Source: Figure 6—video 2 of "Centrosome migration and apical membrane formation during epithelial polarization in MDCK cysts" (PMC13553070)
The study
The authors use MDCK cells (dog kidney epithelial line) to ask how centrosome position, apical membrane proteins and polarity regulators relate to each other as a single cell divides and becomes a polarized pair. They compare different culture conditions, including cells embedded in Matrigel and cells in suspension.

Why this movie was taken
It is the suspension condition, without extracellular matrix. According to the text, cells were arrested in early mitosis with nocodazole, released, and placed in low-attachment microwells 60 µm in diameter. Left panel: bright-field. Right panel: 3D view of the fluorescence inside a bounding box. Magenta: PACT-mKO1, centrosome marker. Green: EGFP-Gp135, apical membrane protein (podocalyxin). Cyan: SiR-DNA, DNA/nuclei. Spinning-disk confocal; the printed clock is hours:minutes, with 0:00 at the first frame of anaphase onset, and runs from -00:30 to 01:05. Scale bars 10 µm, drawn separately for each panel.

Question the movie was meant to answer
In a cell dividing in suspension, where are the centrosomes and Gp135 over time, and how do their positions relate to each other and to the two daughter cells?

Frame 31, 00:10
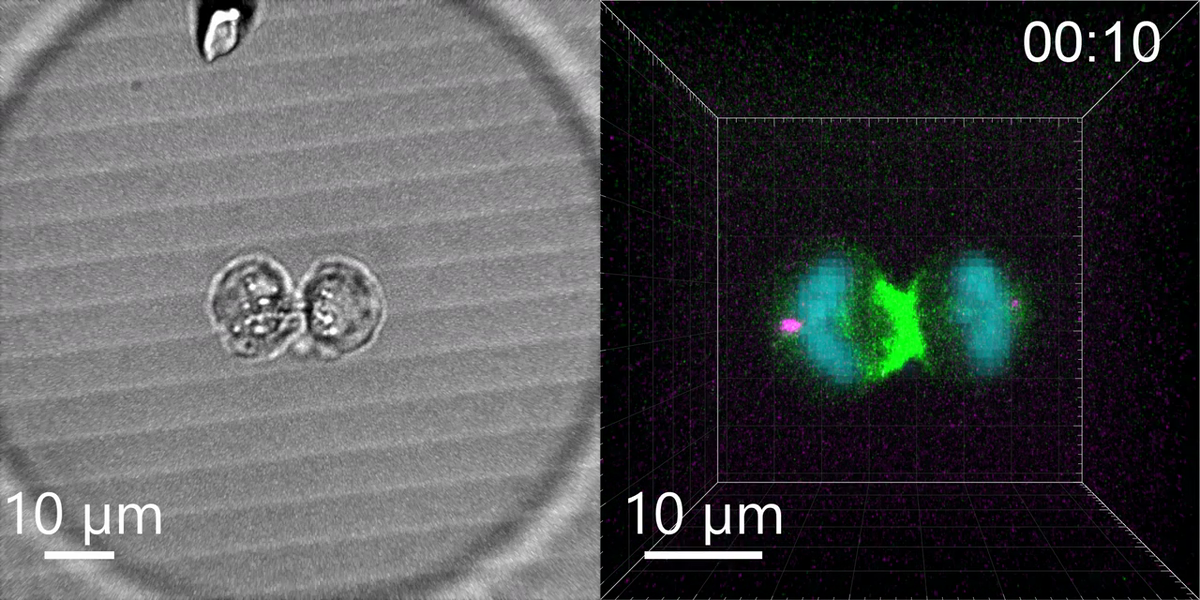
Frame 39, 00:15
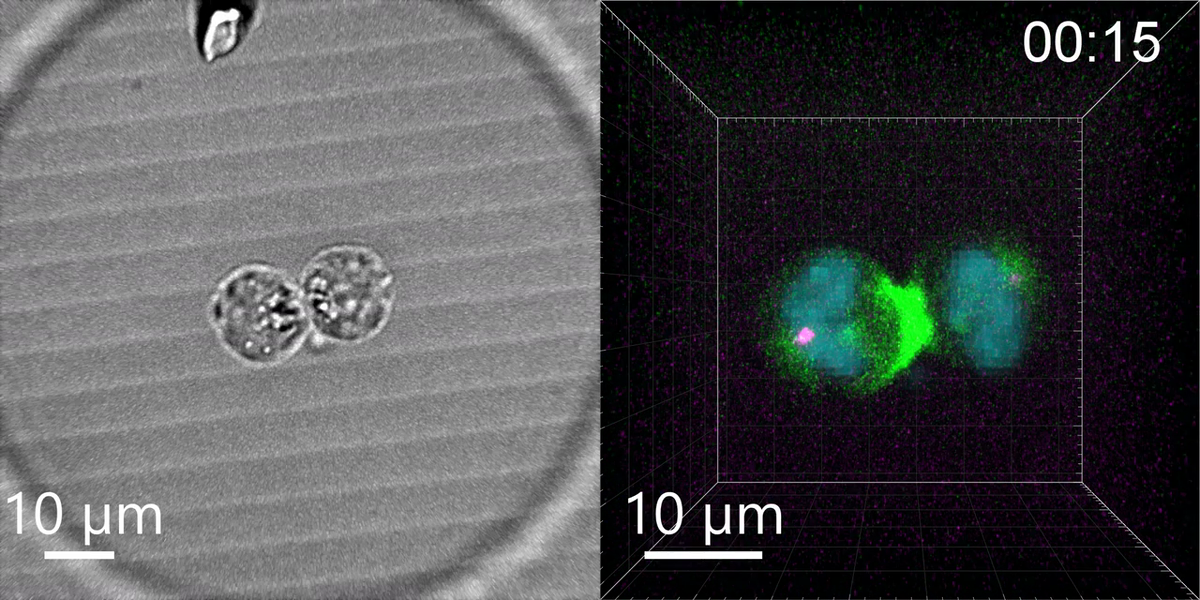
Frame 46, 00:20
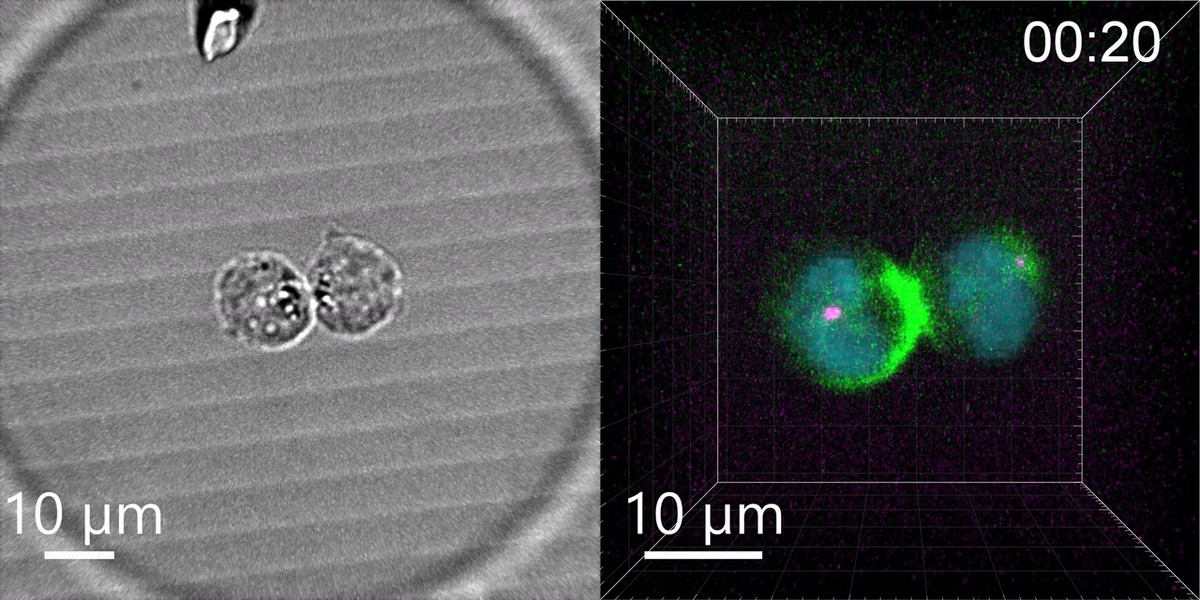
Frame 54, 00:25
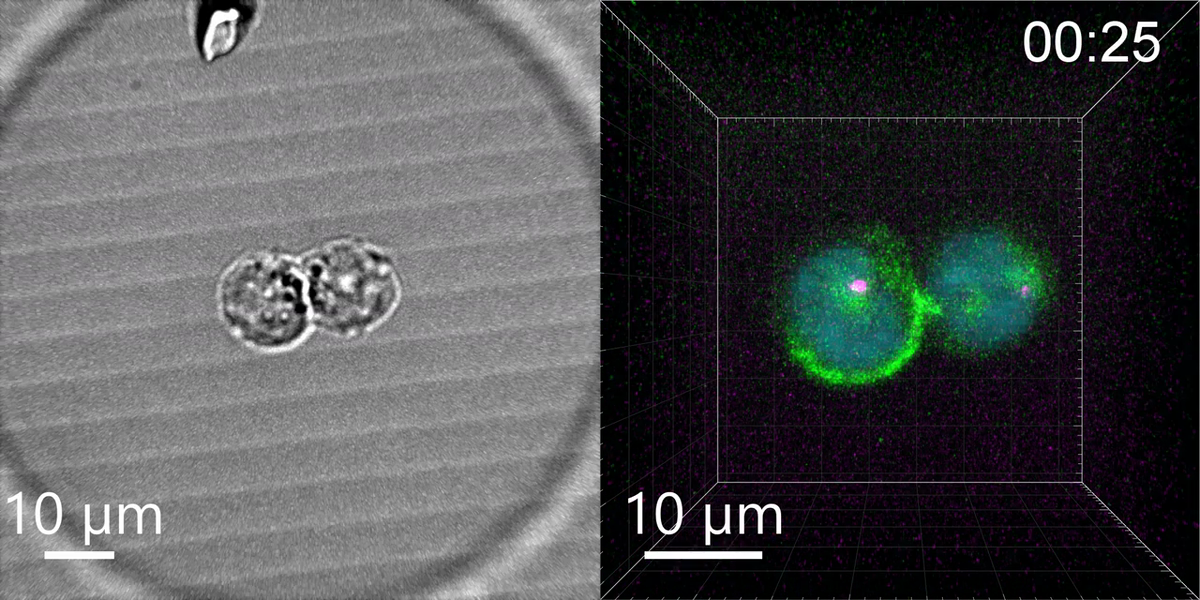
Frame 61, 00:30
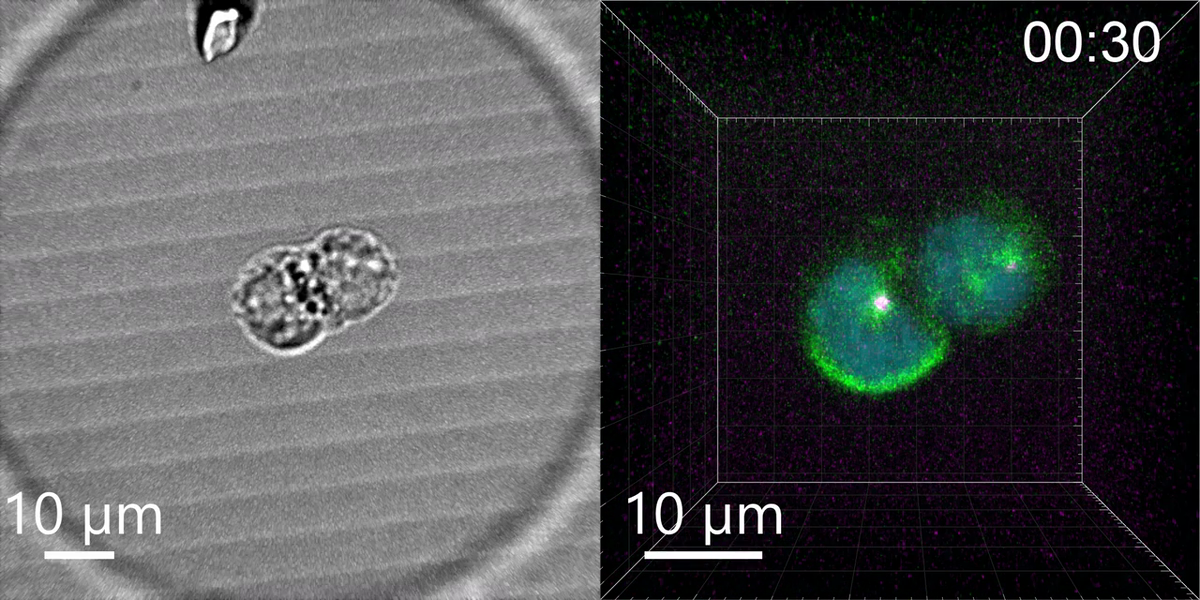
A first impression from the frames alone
Centrosome and Gp135 domain stay roughly opposite each other while their common axis reverses relative to the sister contact. At 00:10 Gp135 sits at the furrow and the centrosome at the outer pole. By 00:30-00:35 the centrosome faces the sister and Gp135 lines the free cortex. In between, both shift in the same rotational sense: the Gp135 crescent slides along one flank while the centrosome crosses the nucleus. The pair axis turns the other way. The notes treat this as centrosome migration plus clearing of the contact. A simpler alternative is that one rigid cortex-centrosome axis turned, with the daughter rolling against its sister like a gear while adhesion was weak. A third possibility is that cortical flow and centrosome movement are mechanically coupled in opposite directions. The nuclear hollow and granules that keep facing the contact argue against whole-cell rolling, but a centrosome can indent a nucleus anew. If rolling is the cause, the 'inverted' layout without matrix could begin as a failure to hold the daughter's orientation at the bridge, and not as a polarity decision.

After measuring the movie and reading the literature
Polarity inverts in one daughter without whole-cell rolling
In one floating kidney cell that divides, an apical membrane protein leaves the contact with the sister cell while the centrosome moves toward it, and the nucleus turns slightly the other way, so this daughter did not simply roll over.

What could not be tested comes first: only one suspension division was supplied, 3D angles are lost in the rendered view, no marker follows the cortex, and no figure of the paper could be opened. The conclusion concerns one daughter of one division.

In that daughter Gp135 starts at the furrow and the centrosome at the outer pole. By 00:30 Gp135 lines the free surface and the centrosome lies near the projected centre, on the sister side of the nucleus. The first reader asked whether one rigid axis was turned by a rolling cell.

The reversal is real. Gp135 moves from 9 to 110 degrees off the contact direction, clockwise, from 00:10 to 00:30, while the pair axis turns anticlockwise. The centrosome shares the clockwise sense up to 00:25. These points favour the reader. 'Roughly opposite' holds in projection to 00:20 (about 150-165 degrees); later the centrosome's direction is poorly defined.

Rolling needs nucleus and Gp135 to turn together. They do not. By angular cross-correlation from 00:10 to 00:30 the nucleus turns +37 degrees (30 to 45), in the sense of the pair axis (+24), while Gp135 turns -90 (-120 to -48). The same measurement recovers a known -60 degree rotation. Against this test, nuclei change shape and the correlation is moderate (0.73). The simpler hollow measure is too broad at 00:25 to decide alone, and the granule offset is weak. The Gp135 arc also widens with one edge at the contact before leaving it (early frames saturated), and the centrosome's projected radius falls from 0.62 to 0.11 of the cell radius while Gp135 stays at the rim.

The sister shows no sliding crescent, and its centrosome drifts in the same sense after 00:20, not the opposite sense that gears require. In two of two Matrigel divisions centrosomes move inward while Gp135 goes to the midline, so the two movements can part, though under other conditions.

The source paper reports the joint event for three averaged cells and draws the two movements as opposite. It has no text on rotation. Centrosome movement to the bridge and outer Gp135 in early doublets are known. What remains new is small: opposite turning of nucleus and Gp135, and a one-sided slide in one of two daughters. Slip of the cortex over the interior fits that turning and is untested. I put separate movements without rolling at 0.85 for this cell, and rolling of either kind at about 0.05.

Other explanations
(a) Rigid rolling of the whole daughter. Needs nucleus, Gp135 and centrosome to turn together. Tested: nucleus and Gp135 turn in opposite senses; arc width changes and the centrosome loses radius or opposition. For it: shared sense of Gp135 and centrosome to 00:25, opposite pair axis, projected opposition to 00:20. About 0.03.
(b) Gear rolling of both daughters. Gears in contact turn oppositely; the sister's centrosome drifts clockwise relative to the contact after 00:20 (202 to 140), the same sense, and its Gp135 does not slide. For it: before 00:20 the sister centrosome shifts +10 (192 to 202), within error. About 0.02.
(c) Cortex slips over a fixed interior and is coupled to the centrosome. Not excluded: opposite turning of nucleus and Gp135 is what slip would give, and the shared early sense fits. Against: no slide in the sister, and the two movements part in Matrigel and in the aggregate, under other conditions. Needs beads or photoconversion, not available. About 0.10 coupled; flow of Gp135 alone is part of the best explanation.
(d) Projection effect. Depth is lost, so 3D opposition cannot be measured; the box looks fixed, so camera rotation is unlikely.

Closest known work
PMC13553070 (opened; nearest): the same joint reversal and the same reading. Left over: nucleus and Gp135 turn oppositely, and one of two daughters shows a one-sided slide.
PMC8933627 (opened): centrosomes reorient to the bridge before abscission in HeLa and zebrafish, often one first; no podocalyxin, no suspension.
PMC11609601 (opened): early MDCK doublets in Matrigel with outer apical proteins, then endocytosis; same inverted layout, fixed cells, reverse direction.
PMC8016639 (opened): MDCK gp135-GFP in suspension at 7-14 days; no first division.
PMC4822036 (abstract only): Rab35 tethers podocalyxin vesicles at the cleavage site.
PMC7394549 (abstract only): chiral flows in C. elegans divisions; nearest hit for rotation, other system.

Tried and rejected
First masks were poor; there the nuclear centroid drifted anticlockwise relative to the contact (about 187 to 256), also not with Gp135, but I do not rely on it. Two-circle fits replaced them; they are poor at 00:35, and from 00:30 the sister's hollow measure reads -142 and -152, probably from overlap. The hollow alone was rejected as decisive because its range at 00:25 (-78 to -1) overlaps Gp135 (-81 to -59); a check was run for that reason. Single-step Gp135 rotation from 00:20 to 00:25 is wide (-132 to -9) and 00:25 to 00:30 includes zero (-105 to +15), so only longer intervals are used. Granule script failed once, rerun with symmetric disc. Centrosome azimuth at 00:30 and 00:35 discarded. Searches on rolling found no MDCK precedent.

